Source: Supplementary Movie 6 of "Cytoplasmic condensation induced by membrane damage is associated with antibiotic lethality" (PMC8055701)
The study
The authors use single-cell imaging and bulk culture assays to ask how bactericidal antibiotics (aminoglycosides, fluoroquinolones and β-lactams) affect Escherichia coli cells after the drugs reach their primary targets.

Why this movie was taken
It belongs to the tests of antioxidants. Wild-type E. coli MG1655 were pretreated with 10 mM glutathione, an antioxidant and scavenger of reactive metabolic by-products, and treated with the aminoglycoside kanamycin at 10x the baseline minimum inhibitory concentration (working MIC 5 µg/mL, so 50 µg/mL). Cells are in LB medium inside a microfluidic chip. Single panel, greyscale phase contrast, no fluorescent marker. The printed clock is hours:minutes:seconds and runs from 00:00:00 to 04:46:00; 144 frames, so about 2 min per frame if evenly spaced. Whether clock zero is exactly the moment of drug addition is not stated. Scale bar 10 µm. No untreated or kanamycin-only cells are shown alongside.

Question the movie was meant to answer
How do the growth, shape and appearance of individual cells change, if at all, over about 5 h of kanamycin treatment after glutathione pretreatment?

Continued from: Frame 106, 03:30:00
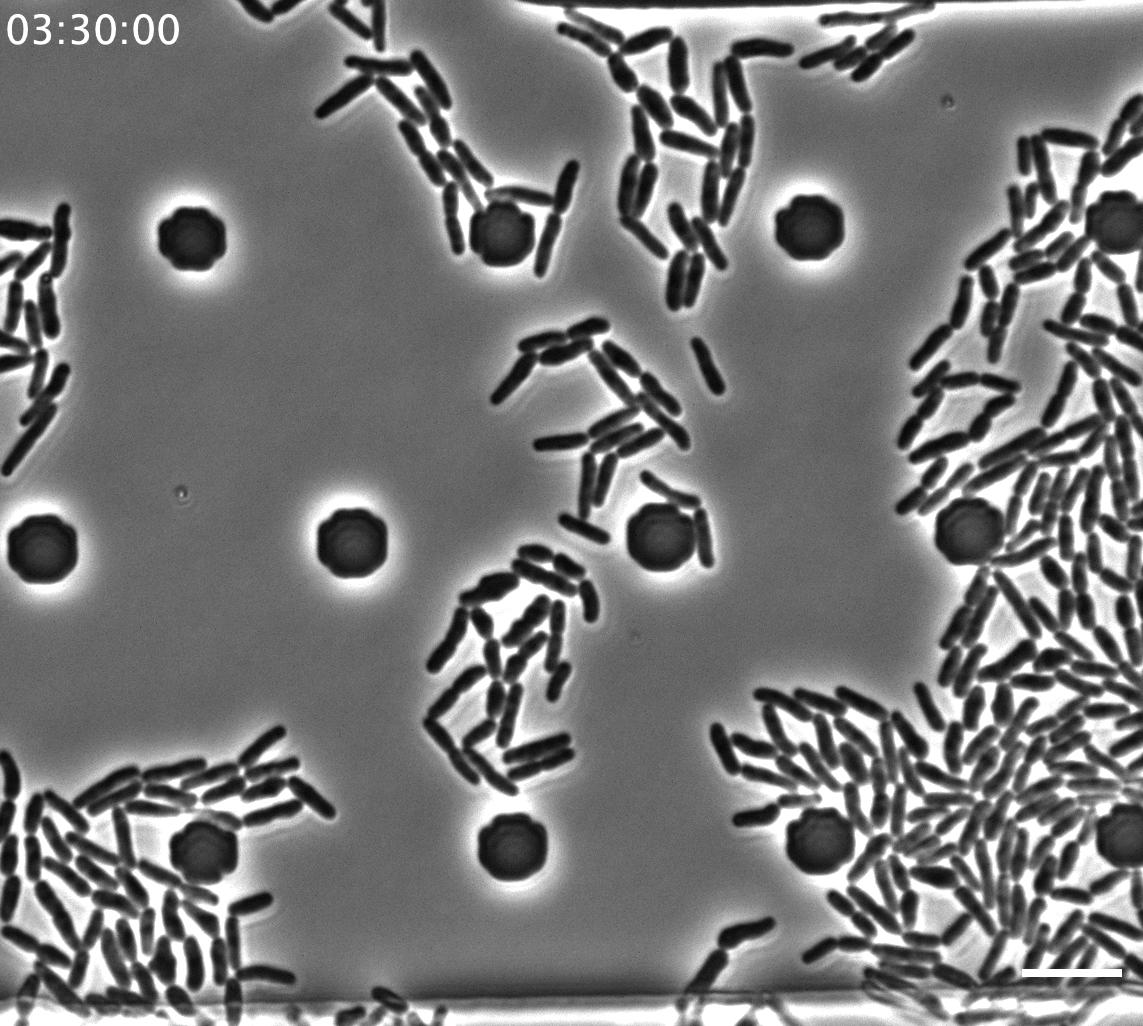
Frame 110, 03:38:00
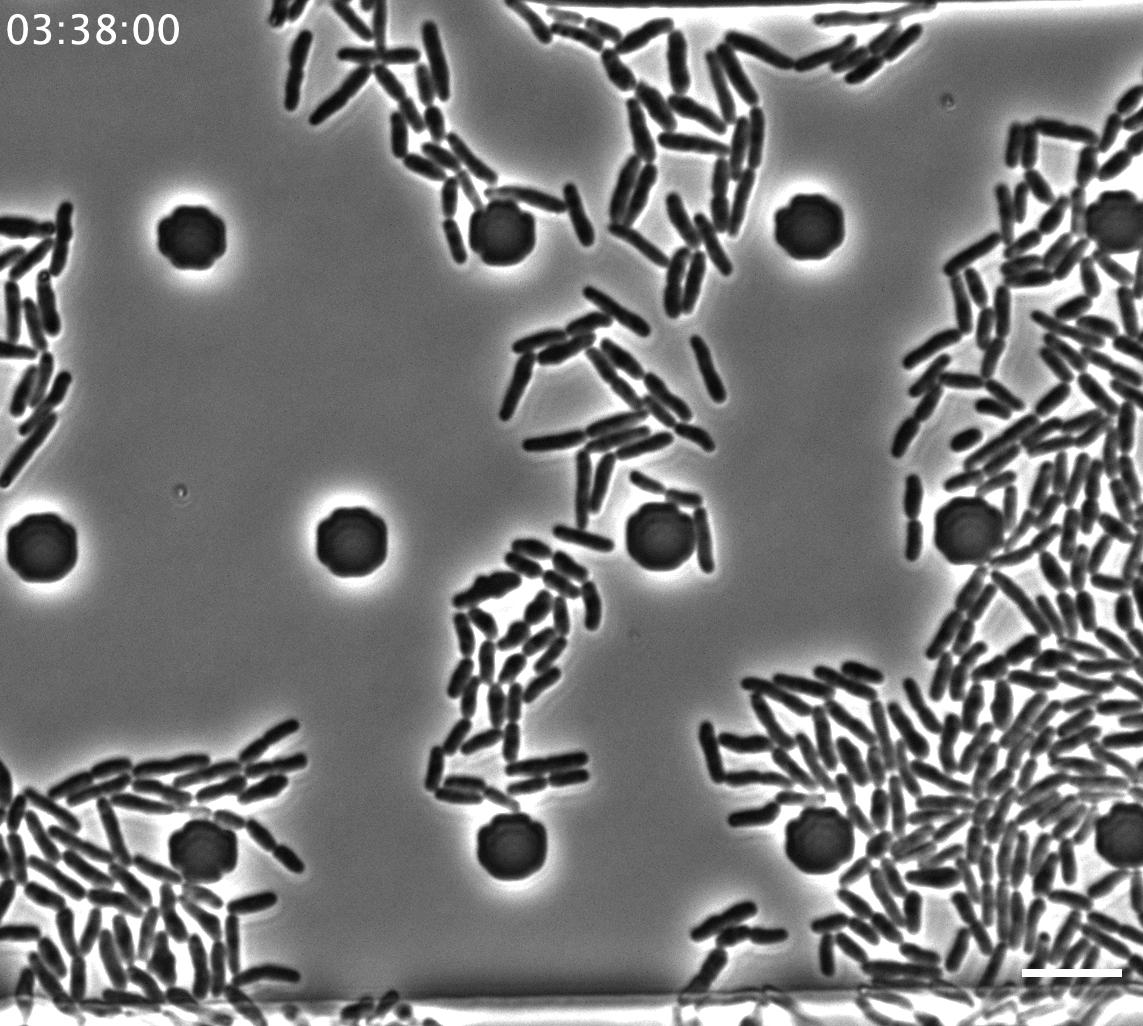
The population is still elongating and dividing, so translation and septum building both remain functional at 3 h 38 min. The isolated rod between the top ring and the mid-chamber post, along with several rods in the upper mid-chamber group, lengthen by about 15% in 8 minutes. That implies a doubling time near 40 minutes, unchanged from the previous interval.

Septation is concentrated in the lower mid-chamber group, where long rods split into stubby daughters and the chain folds tighter as its joints hinge. The bulging cell there gains about 15%, to 7 µm, without separating. It has been one continuous, uneven cell since its birth around 03:06, so overlapping sisters cannot explain its outline; a local wall defect can. It stays dark, and its neighbours divide.

At the right-hand colony's upper edge, a rod splits and one daughter swings over its neighbour. Sudden regrouping elsewhere is transport: one rod leaves the upper post as a similar one lands on the mid-chamber group, and another joins the lower-wall cells. I see no lysis.

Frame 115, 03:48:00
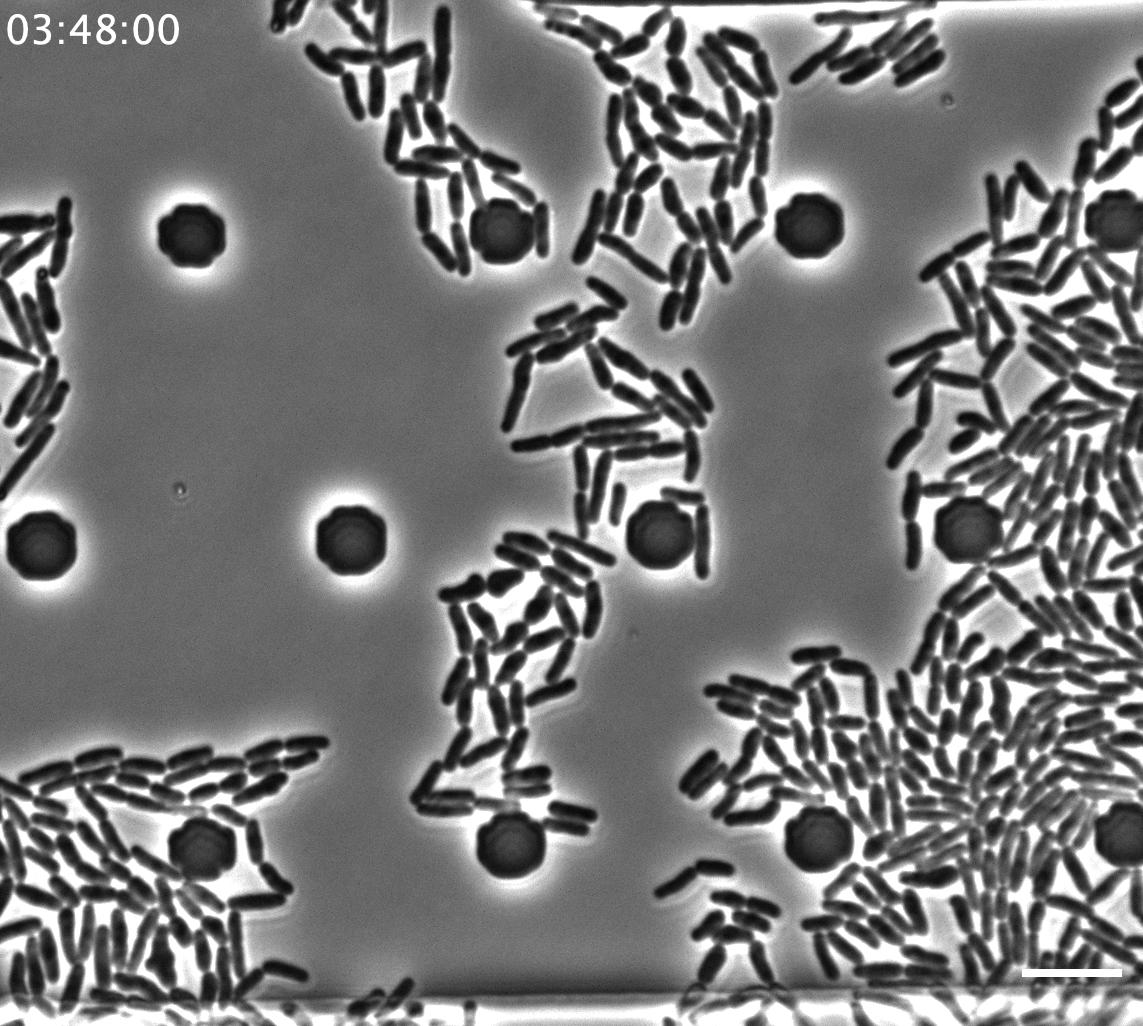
The cells keep completing septation at 3 h 48 min, so protein and wall synthesis still support proliferation. The bulging cell in the lower mid-chamber group constricts from about 03:40 and divides by 03:44 at about 7.5 µm, nearly 40 minutes after its birth. Both daughters inherit the disorder: one is a rod with a swollen inner end, the other a short oval nearly 2 µm wide. Division is therefore not blocked, but the abnormal wall shape passes to the next generation. Beside the lower post, two long parallel rods, already waisted at 03:38, come apart, and their outer daughters swing away together between 03:46 and 03:48.

Elongation is uneven: a long rod at the edge of the upper-post group gains about 20% in 10 minutes, while the rod along the mid-chamber post and the left rod of the upper mid-chamber group gain only about 10 to 15%. Many newborns are short. Slight slowing from crowding, nutrient depletion or mild kanamycin action is possible, but these differences are only a few pixels.

The isolated rod drifts into the upper mid-chamber group, and the right-hand colony's edge abruptly regroups, probably through flow. No cell visibly pales or lyses.

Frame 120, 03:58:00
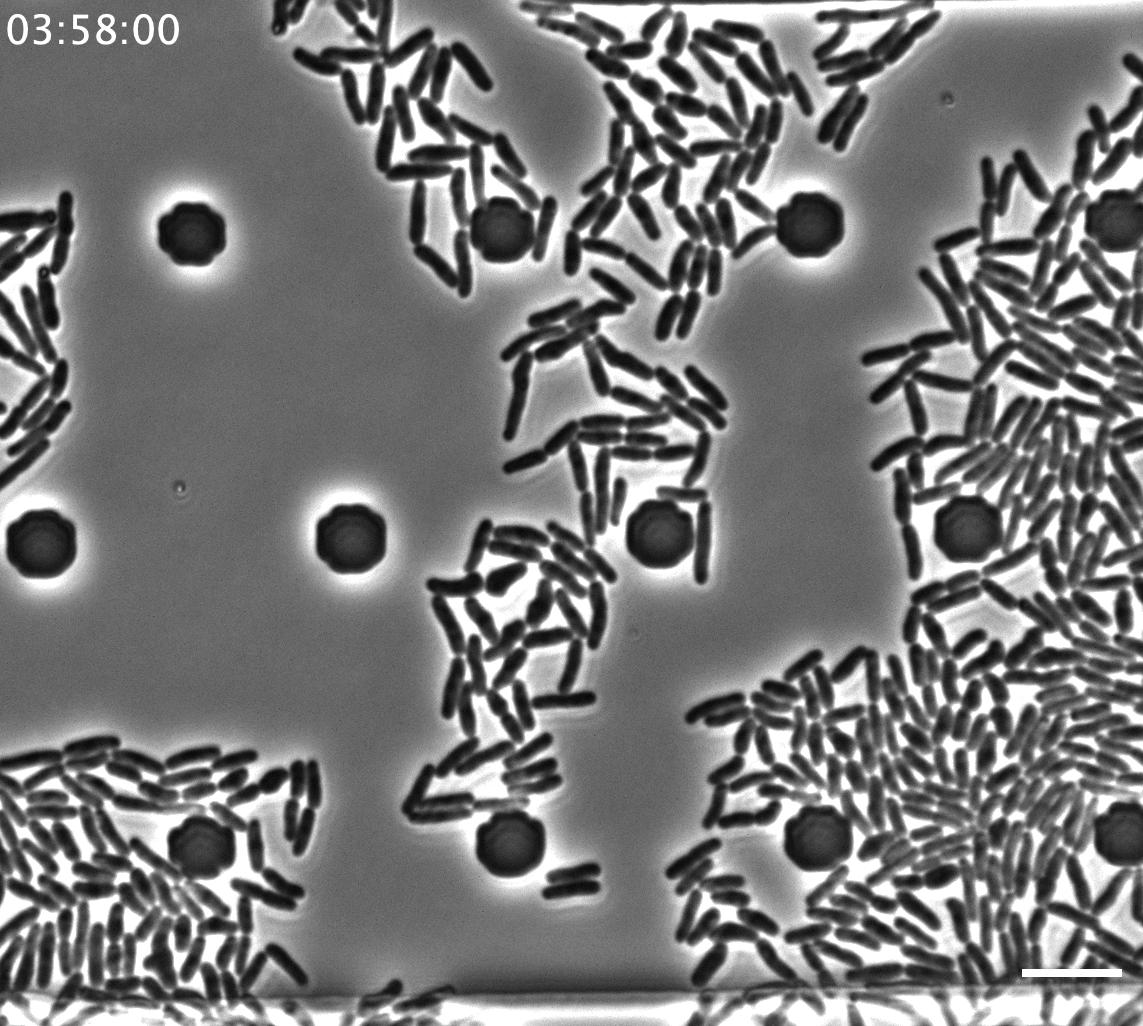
The cells still finish septation and keep elongating at 3 h 58 min, so translation remains adequate, though growth may be slowing slightly. The rod along the mid-chamber post, the left rod of the upper mid-chamber group and the freed pair by the lower post gain only about 10 to 14% in 10 minutes. The rod projecting from the lower mid-chamber group gains roughly 20%. These imply doubling times of about 38 to 70 minutes. Modest gains also appeared in the previous interval, but crowding, nutrient depletion, cell age or measurement error could explain them as readily as kanamycin.

The nearly 10 µm rod in the upper-post group separates, and one dark daughter swings out by 03:56. In the upper mid-chamber group, long parallel rods become shorter end-to-end pairs. The two daughters of the bulging cell each lengthen by about 15%, as fast as many normal rods, and stay dark; the oval one remains nearly 2 µm wide, so its wall defect costs it little growth.

The lower-left chain's tip folds abruptly by 03:54, and the lower-wall cluster meets the right-hand colony, probably through flow plus growth. I see no lysis.

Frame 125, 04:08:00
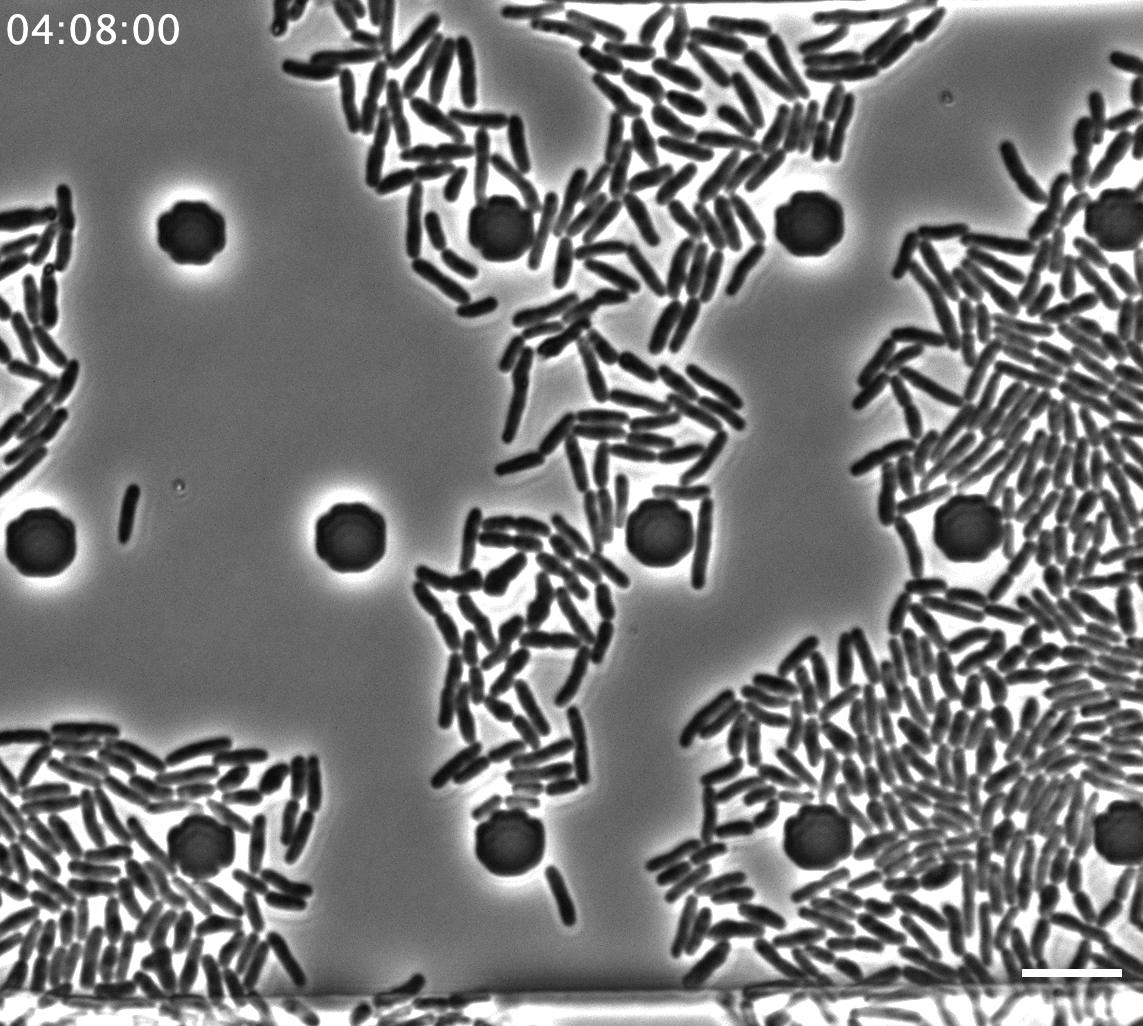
The cells still grow and divide past four hours, but the slowing now looks more credible, at least in some of them. The rod along the mid-chamber post and the left rod of the upper mid-chamber group each gain only 8 to 9% in 10 minutes, reaching about 9 and 10 µm, a doubling time near 80 minutes. This continues their earlier decline, so it is less easily dismissed as measurement error. Both lie at open edges, so local crowding is a poor explanation; chamber-wide nutrient depletion, cell-specific stress or mild kanamycin action remain possible. The left rod also develops a small, dark-rimmed spot near its middle, which could be an inclusion of aggregated protein, a particle on its surface or a local wall change.

Septation continues: at the foot of the upper-post group, the long arm of a V appears to separate, and its shorter daughters swing apart by 04:06. The oval daughter of the bulging cell elongates by nearly 20%, to about 5 µm, a doubling time near 40 minutes, so it grows faster than the two slow rods despite its distorted wall.

The right-hand colony's edge folds inward by 04:00, a rod lands in the open area, and one of the freed pair leaves by 04:02, so flow probably drives these jumps. I see no lysis.

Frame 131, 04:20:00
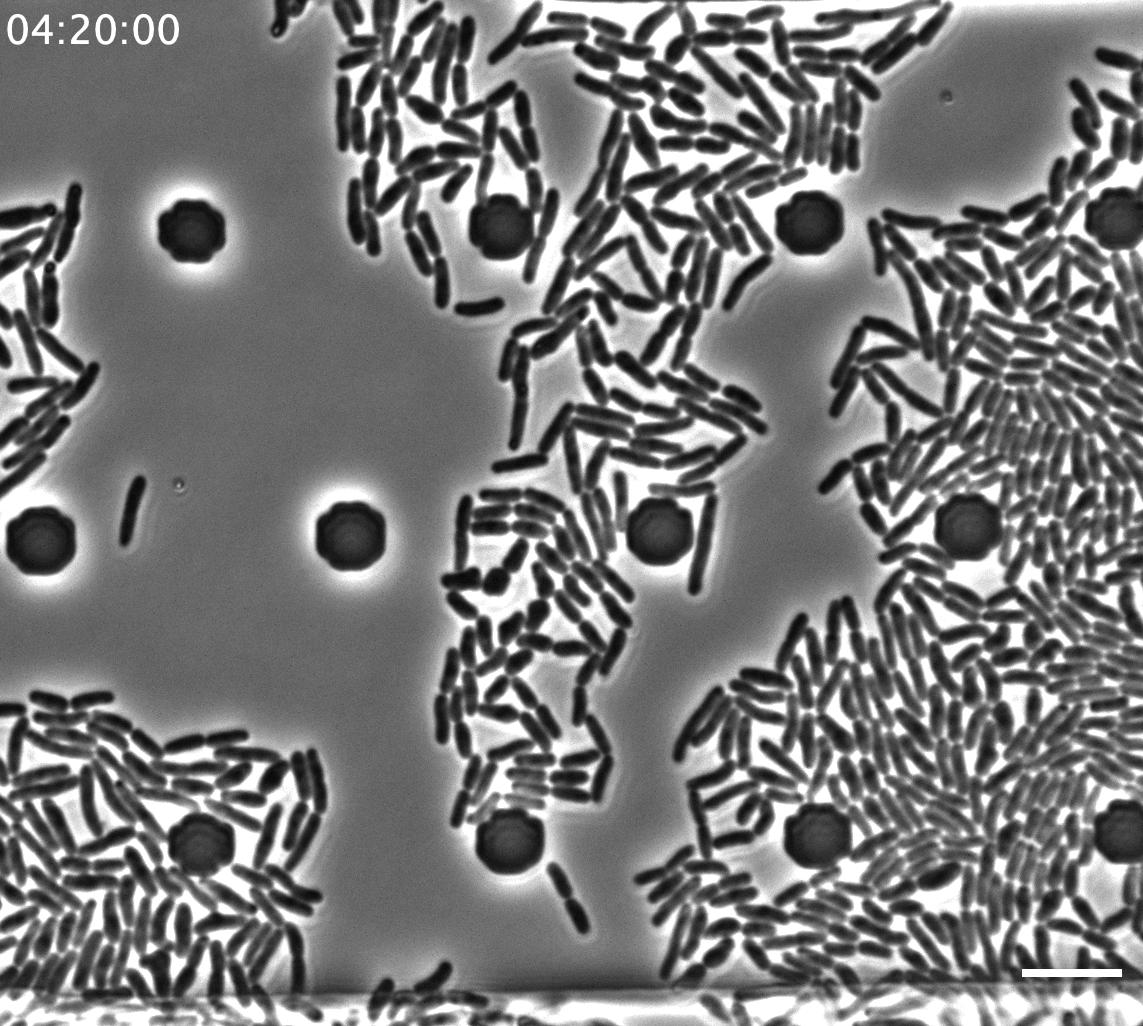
The cells still build wall and septa at 4 h 20 min, but growth rates now differ clearly between individuals. The lone rod in the open area lengthens by about 20% in 12 minutes, from 6.0 to 7.2 µm, and the rod trailing from the lower post gains nearly 25% while constricting into two end-to-end daughters by 04:18. These imply doubling times of about 38 to 46 minutes. The rod along the mid-chamber post gains only about 13%, passing 10 µm without clearly dividing, and the left rod of the upper mid-chamber group gains about 6%, with its dark-rimmed spot still in place. Faster cells in the same medium make chamber-wide nutrient depletion a weaker explanation for these slow ones; cell-specific stress, cell age or uneven kanamycin injury remain possible.

The oval cell in the lower mid-chamber group pinches unevenly by about 04:14, giving a squat, blocky stub nearly 2 µm wide and a narrower rod. Septation therefore works in this lineage, but its wall shape has not recovered. A wide, spindle-shaped cell beside the lower-right post also stays dark, without visible lysis. One rod leaves the right-hand colony's edge by 04:14, and several chain arms fold abruptly, probably through flow.

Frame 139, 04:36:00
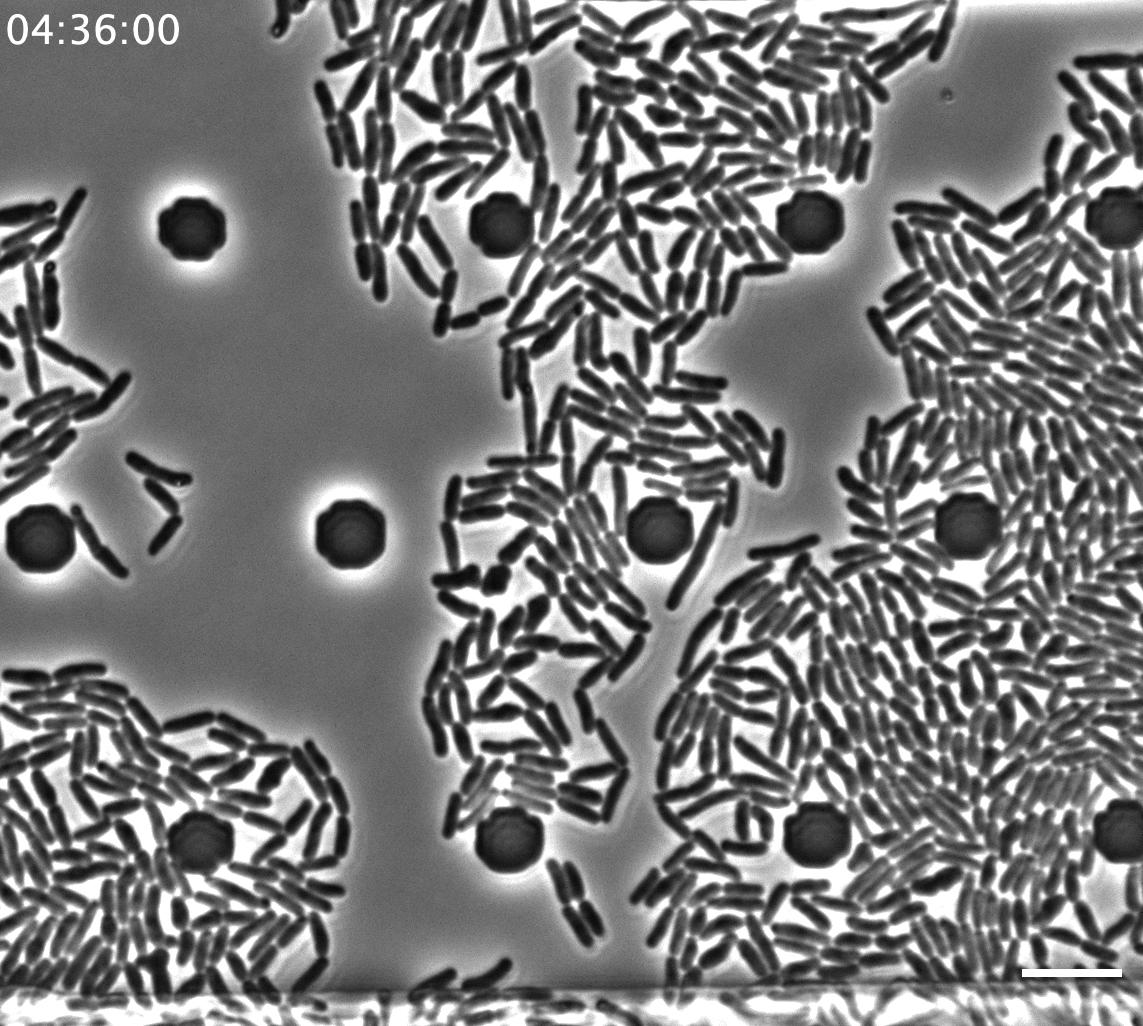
The population still grows and divides at 4 h 36 min, but individual cells diverge further, so protein synthesis is supporting proliferation unevenly. The rod at the left edge of the lower mid-chamber group lengthens by about a third and becomes two end-to-end cells. The lone rod in the open area bends at a division site by 04:24 and separates into two by 04:28, when a second, waisted rod lands beside it. A short rod at the foot of the upper-post group splits at under 6 µm, giving daughters near 3 µm.

By contrast, the left rod of the upper mid-chamber group stops: it stays near 10.8 µm from about 04:26, undivided, with the dark-rimmed spot still at its middle. The rod along the mid-chamber post gains about 15% in 16 minutes, reaching 12 µm without clear septation, a doubling time near 80 minutes. Kanamycin injury or cell-specific stress could explain both; arrest without lysis is how cells first respond in the companion movie with kanamycin alone. The blocky stub in the lower group barely enlarges, while its swollen-ended relative gains about 20%, and both stay dark.

Between 04:22 and 04:26 a flow burst collapses the right-hand colony's open arms together and single rods land elsewhere, including beside the lower-post pair, whose four cells are therefore not all its offspring. I see no lysis.

